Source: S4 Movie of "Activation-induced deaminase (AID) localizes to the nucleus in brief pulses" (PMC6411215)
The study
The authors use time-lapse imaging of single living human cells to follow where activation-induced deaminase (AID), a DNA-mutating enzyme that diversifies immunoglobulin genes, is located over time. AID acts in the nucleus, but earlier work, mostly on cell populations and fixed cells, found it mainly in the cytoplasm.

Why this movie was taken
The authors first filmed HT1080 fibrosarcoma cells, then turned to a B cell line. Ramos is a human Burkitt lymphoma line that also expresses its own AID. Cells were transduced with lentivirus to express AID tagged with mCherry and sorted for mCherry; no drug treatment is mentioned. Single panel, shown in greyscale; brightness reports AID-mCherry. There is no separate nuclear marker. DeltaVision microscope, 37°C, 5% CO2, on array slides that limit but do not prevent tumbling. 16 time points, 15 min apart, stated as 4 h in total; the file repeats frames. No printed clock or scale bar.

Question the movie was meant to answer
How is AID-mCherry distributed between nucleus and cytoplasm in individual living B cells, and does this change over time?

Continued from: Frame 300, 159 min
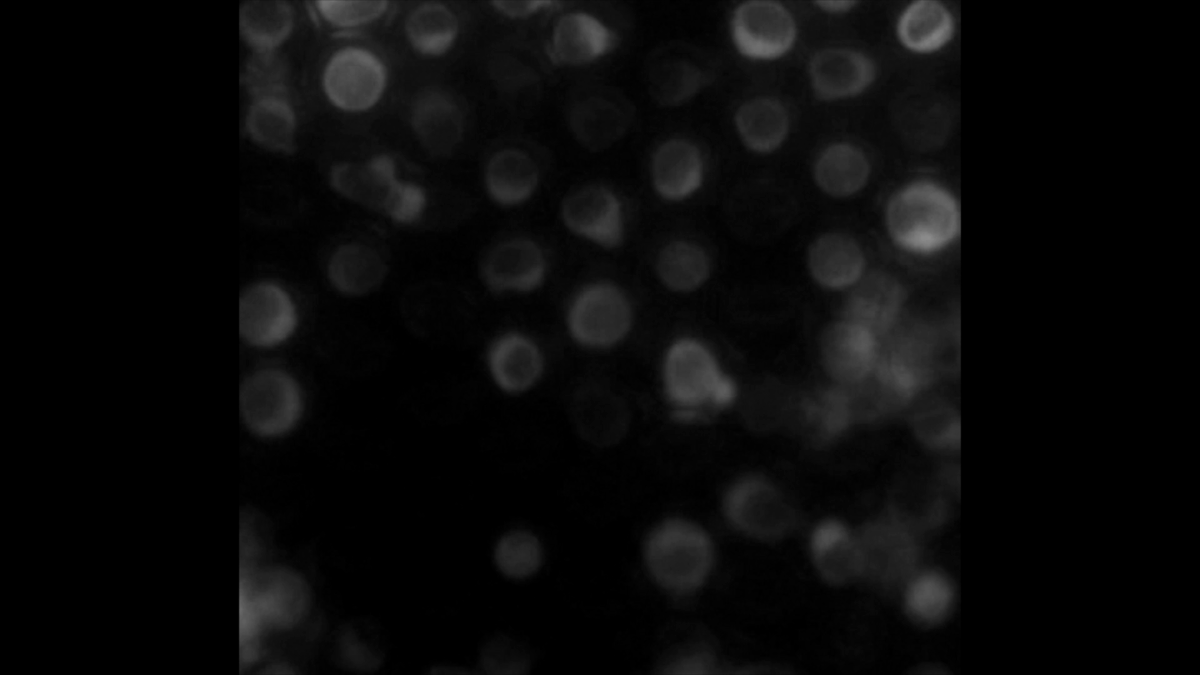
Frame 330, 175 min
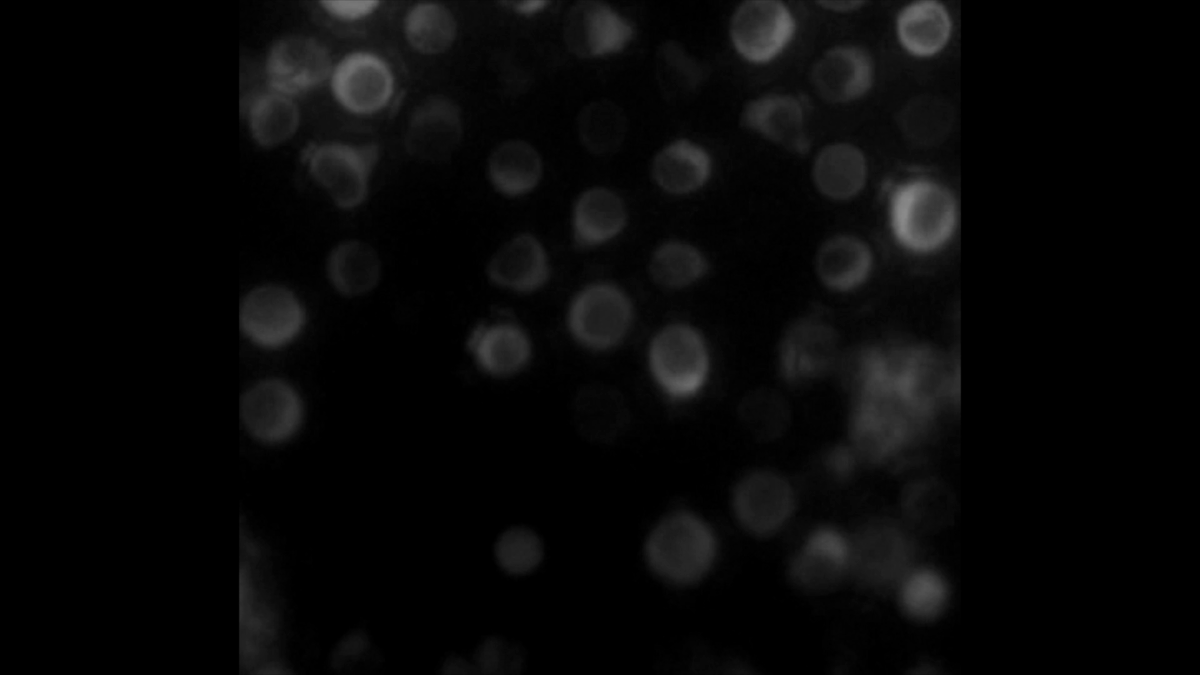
AID returns to a cytoplasmic pattern in several cells that looked even at 159 min. The bright cell near the top-left corner again shows an AID-rich ring around a dim, probably nuclear, disc, so its evenness lasted a single sample. The large central cell regains a moderate ring without moving. Brief nuclear entry followed by CRM1 export could produce such reversals, but so could rolling or a focus shift. Because they happen within one 15-minute step, their true timing is unresolved.

The large cell beside the right-hand clump now carries its AID-rich crescent on another side, against a clearer dim oval. It evidently can turn, which corrects my 159-minute suggestion of fixed polarity. The cell below it gains a crescent, while the upper left-hand cell and one below the clump become more even, so there is no shared shift.

The multilobed cell has condensed into a two-pointed shape, a round neighbour has become angular, and the bright oval cell has withdrawn its lobe. The marked cell, by contrast, again carries a small knob on the side where its AID is richest. This supports reversible contraction or blebbing. No nucleus is clearly AID-enriched.

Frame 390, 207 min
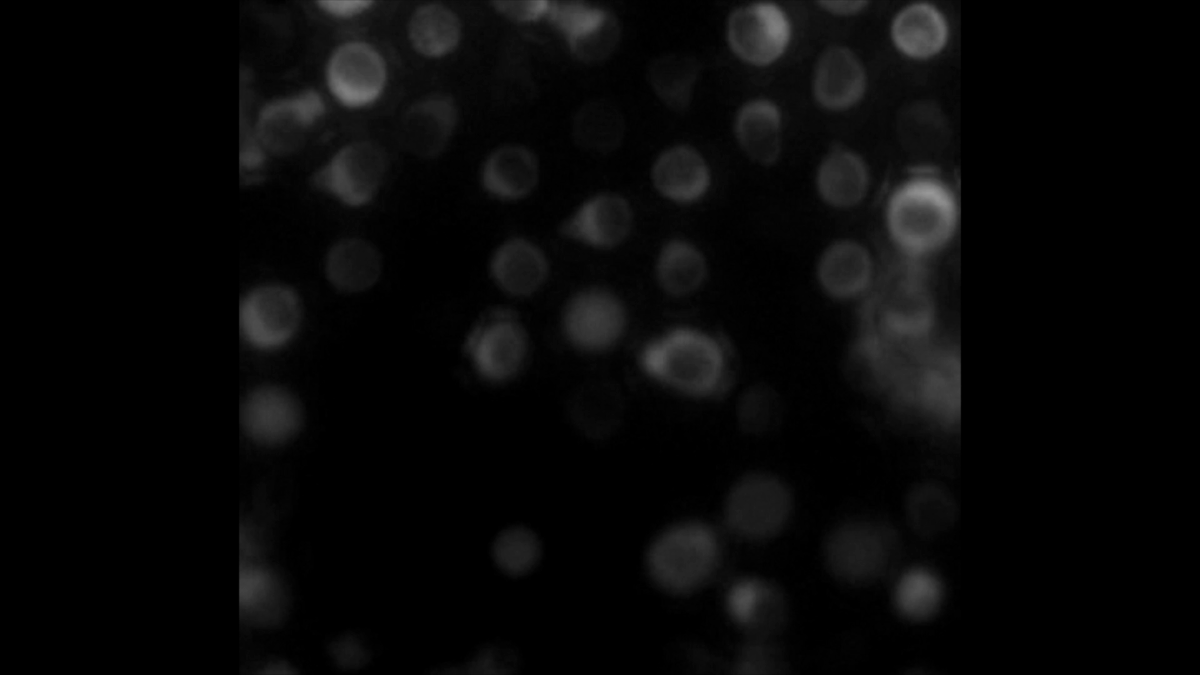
The cells still exclude AID from most resolvable nuclei, but two now glow brightest in the middle. The large central cell keeps its ring through 191 min, then loses it without moving sideways. The lower left-hand cell, which had a dim stripe at 191 min, does the same. Nuclear AID accumulation could produce this, but both outlines also soften while neighbours stay sharp, so these cells have probably left the focal plane individually.

The large cell beside the clump goes from crescent to bright, almost even glow, then to an AID-rich ring around a dim, probably nuclear, disc. A cell below the clump does the reverse: even, crescent, even. Import and export or rolling could explain these opposite reversals, but not a synchronous nuclear pulse.

Shape changes continue: a central-group cell extends a tail that swings to another side, the formerly two-pointed cell redirects a single point, and the bright oval cell pushes out an AID-rich lobe. Cytoplasm carrying AID probably moves into these protrusions during cortical contraction.

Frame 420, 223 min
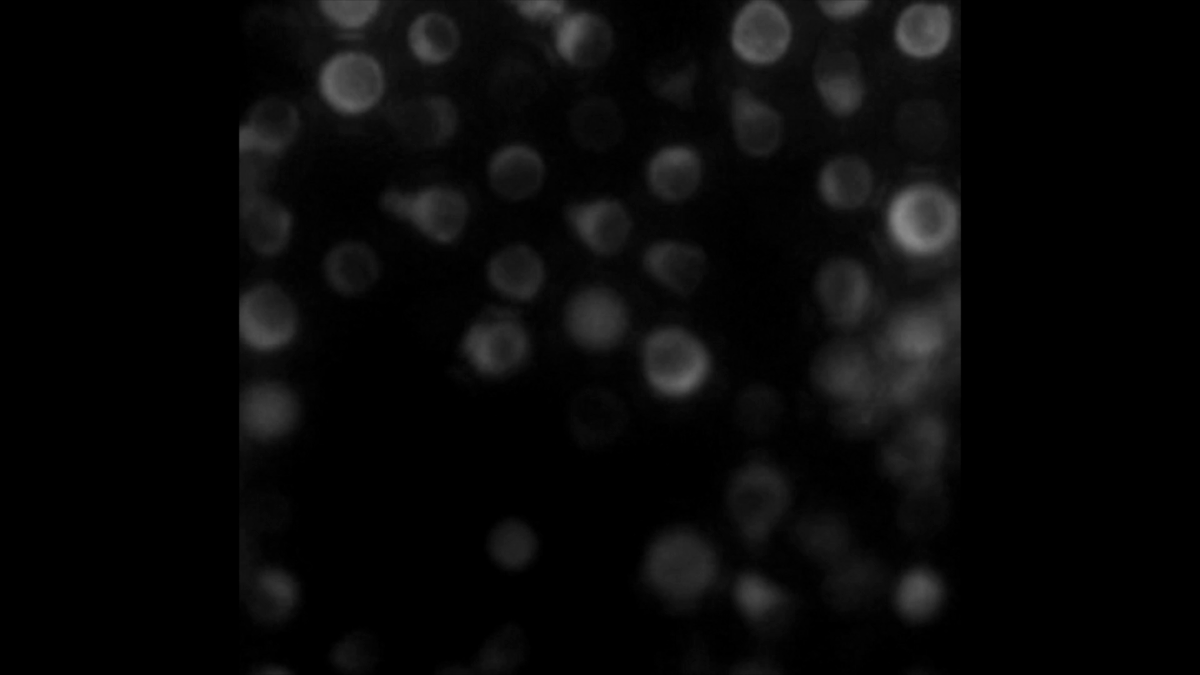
The cells still exclude AID from most resolvable nuclei, and the clearest change this interval is rolling. The large cell beside the clump keeps a sharply dim, probably nuclear, disc while the thickest part of its AID-rich ring moves about a quarter turn. At the top edge, one cell goes from crescent to nearly even while another goes from even to crescent, so there is again no synchronous nuclear pulse.

The large central cell and the lower left-hand cell remain soft-edged and brightest in the middle. That persistence fits cells staying out of focus, but does not exclude lasting nuclear AID.

The bright oval cell has retracted its lobe and rounded up, with AID now richest on the opposite side. A pointed cell near the upper left appears to have moved more than a cell diameter, with a longer tail trailing behind it. If it is the same cell, this favours a motile uropod over a bleb. The clump has loosened again.

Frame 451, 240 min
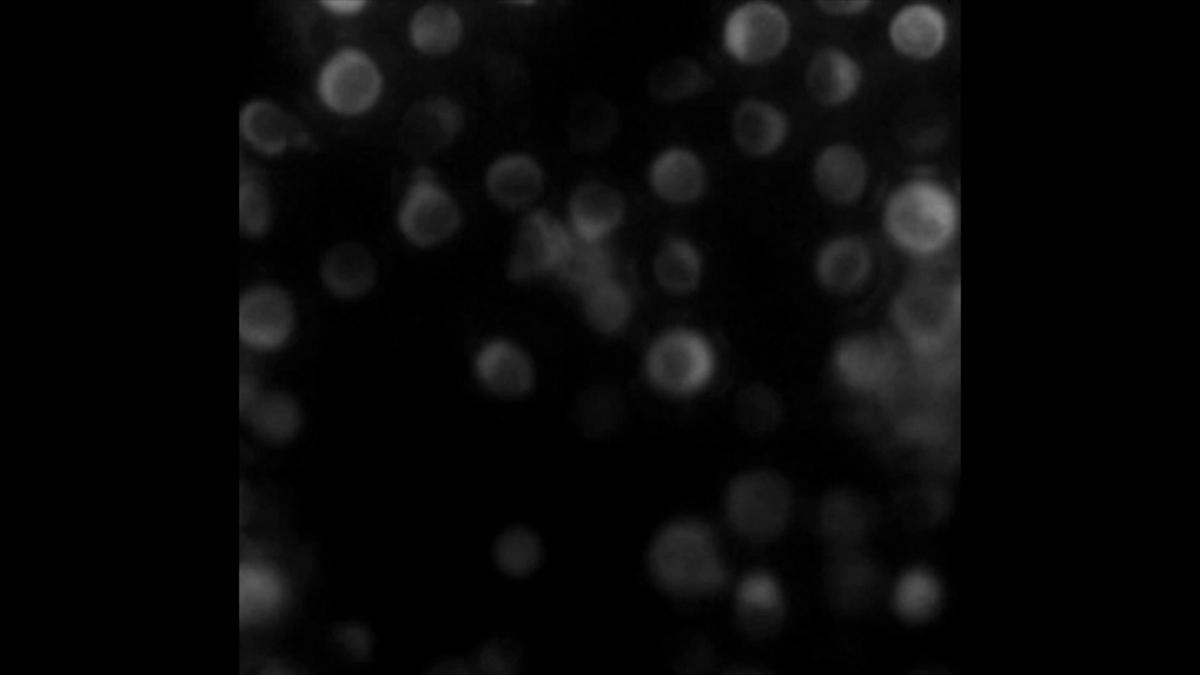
The cells end the film as they began, excluding AID from most resolvable nuclei. The large bright cell beside the right-hand clump changes most: its sharply dim, probably nuclear, disc gives way to a more even glow with a brighter patch on one side. Nuclear import could do this, but so could rolling. At the top edge, one cell loses its crescent while another, nearly even at 223 min, regains one on a new side, so there is still no synchronous pulse. A central-group cell keeps a dim disc as its AID-rich crescent shifts sides, favouring rolling there.

The soft-edged central cell now appears drawn out against an angular neighbour, probably through contact or movement during acquisition, so its compartments cannot be read. Several pointed cells have rounded up. The tailed cell near the upper left has stayed in place, its long tail replaced by a short knob on another side. Ramos cells in other work squirm in place or crawl, with uropods that reverse within minutes (PMC3022012), so a short-lived uropod and a bleb both remain possible.

Over four hours, patterns reverse in single cells, but without a nuclear marker this movie cannot separate brief AID entry from tumbling.

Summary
Ramos cells carry AID, which must reach the nucleus to mutate immunoglobulin genes but endangers the rest of the genome there. Earlier work shows that import, CRM1 export, cytoplasmic retention and faster nuclear degradation set its balance.

Here, most cells whose compartments can be told apart keep AID-mCherry mainly cytoplasmic for four hours, as a ring or crescent around a dim, probably nuclear, region. Individual patterns still change within single 15-minute steps. The cell the authors marked is dim and poorly patterned at first, has a clear crescent from 47 to 111 min, is almost even at 127 min and polarised again at 143. At least five other tracked cells are also even for one sample between clear crescents: three at 111 min, the large cell beside the right-hand clump at 191 and a top-edge cell at 223. Most other cells do not change with them, so no population-wide shift occurs. Crescents also switch sides while the dim region persists (31, 79, 111 and 223 min), showing that cells roll. Meanwhile clumps tighten and loosen, and some cells extend and withdraw tails or knobs.

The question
Partly. The movie shows that AID-mCherry is predominantly cytoplasmic in most readable cells (47, 111, 175 and 240 min), and that its pattern changes and reverses asynchronously. The best candidate for brief nuclear entry is the marked cell at 127 min: it stays in place, its total signal holds, and its crescent returns to nearly the same side. If real, such entry lasts less than about 30 minutes. The large central cell is weaker evidence, because it is one-sided at 47 and 63 min and nearly even only at 79 and 143 to 159 min. An even glow would mean nuclear AID near cytoplasmic levels, but rolling or defocus can mimic it. In fixed Ramos AID-mCherry cells, cytoplasm above and below the nucleus adds to apparent nuclear signal, and confocal sections show little nuclear AID (PMC4565580). The bright-centred cells at 207 min are soft-edged, so I do not count them. Brief entry is therefore compatible with this movie but not proved, and its frequency cannot be measured.

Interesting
1. AID often forms a one-sided crescent (111 and 240 min). This probably reflects an off-centre nucleus and a thick cytoplasmic pole, although local AID retention is possible. I am confident of the asymmetry, not its cause. Co-imaging free GFP, a centrosome marker and a nuclear dye in 3D would separate these.

2. Some cells repeatedly form and lose tails, points or knobs containing AID-mCherry (95, 111, 175 and 207 min); the marked cell is one. Ramos cells form reversible uropods spontaneously (PMC3022012), so these are probably uropods, or else blebs. Faster imaging of membrane and actin, with myosin II inhibition and a viability dye, would test this.

3. Most tracked cells gain total AID-mCherry signal, from about 1.2-fold to more than 2-fold over the film and mostly in the first two hours (marked cell about 1.9-fold), while a few stay flat. The uneven rise argues against display scaling alone and may reflect accumulation, though cells settling into focus could contribute. One that stays flat is a small rounded cell, even from 79 min to the end with a soft outline later. It may be dying or simply not resolved, so lasting evenness need not mean nuclear AID. Z-summed intensity with a co-expressed reference protein and a viability dye would test both.

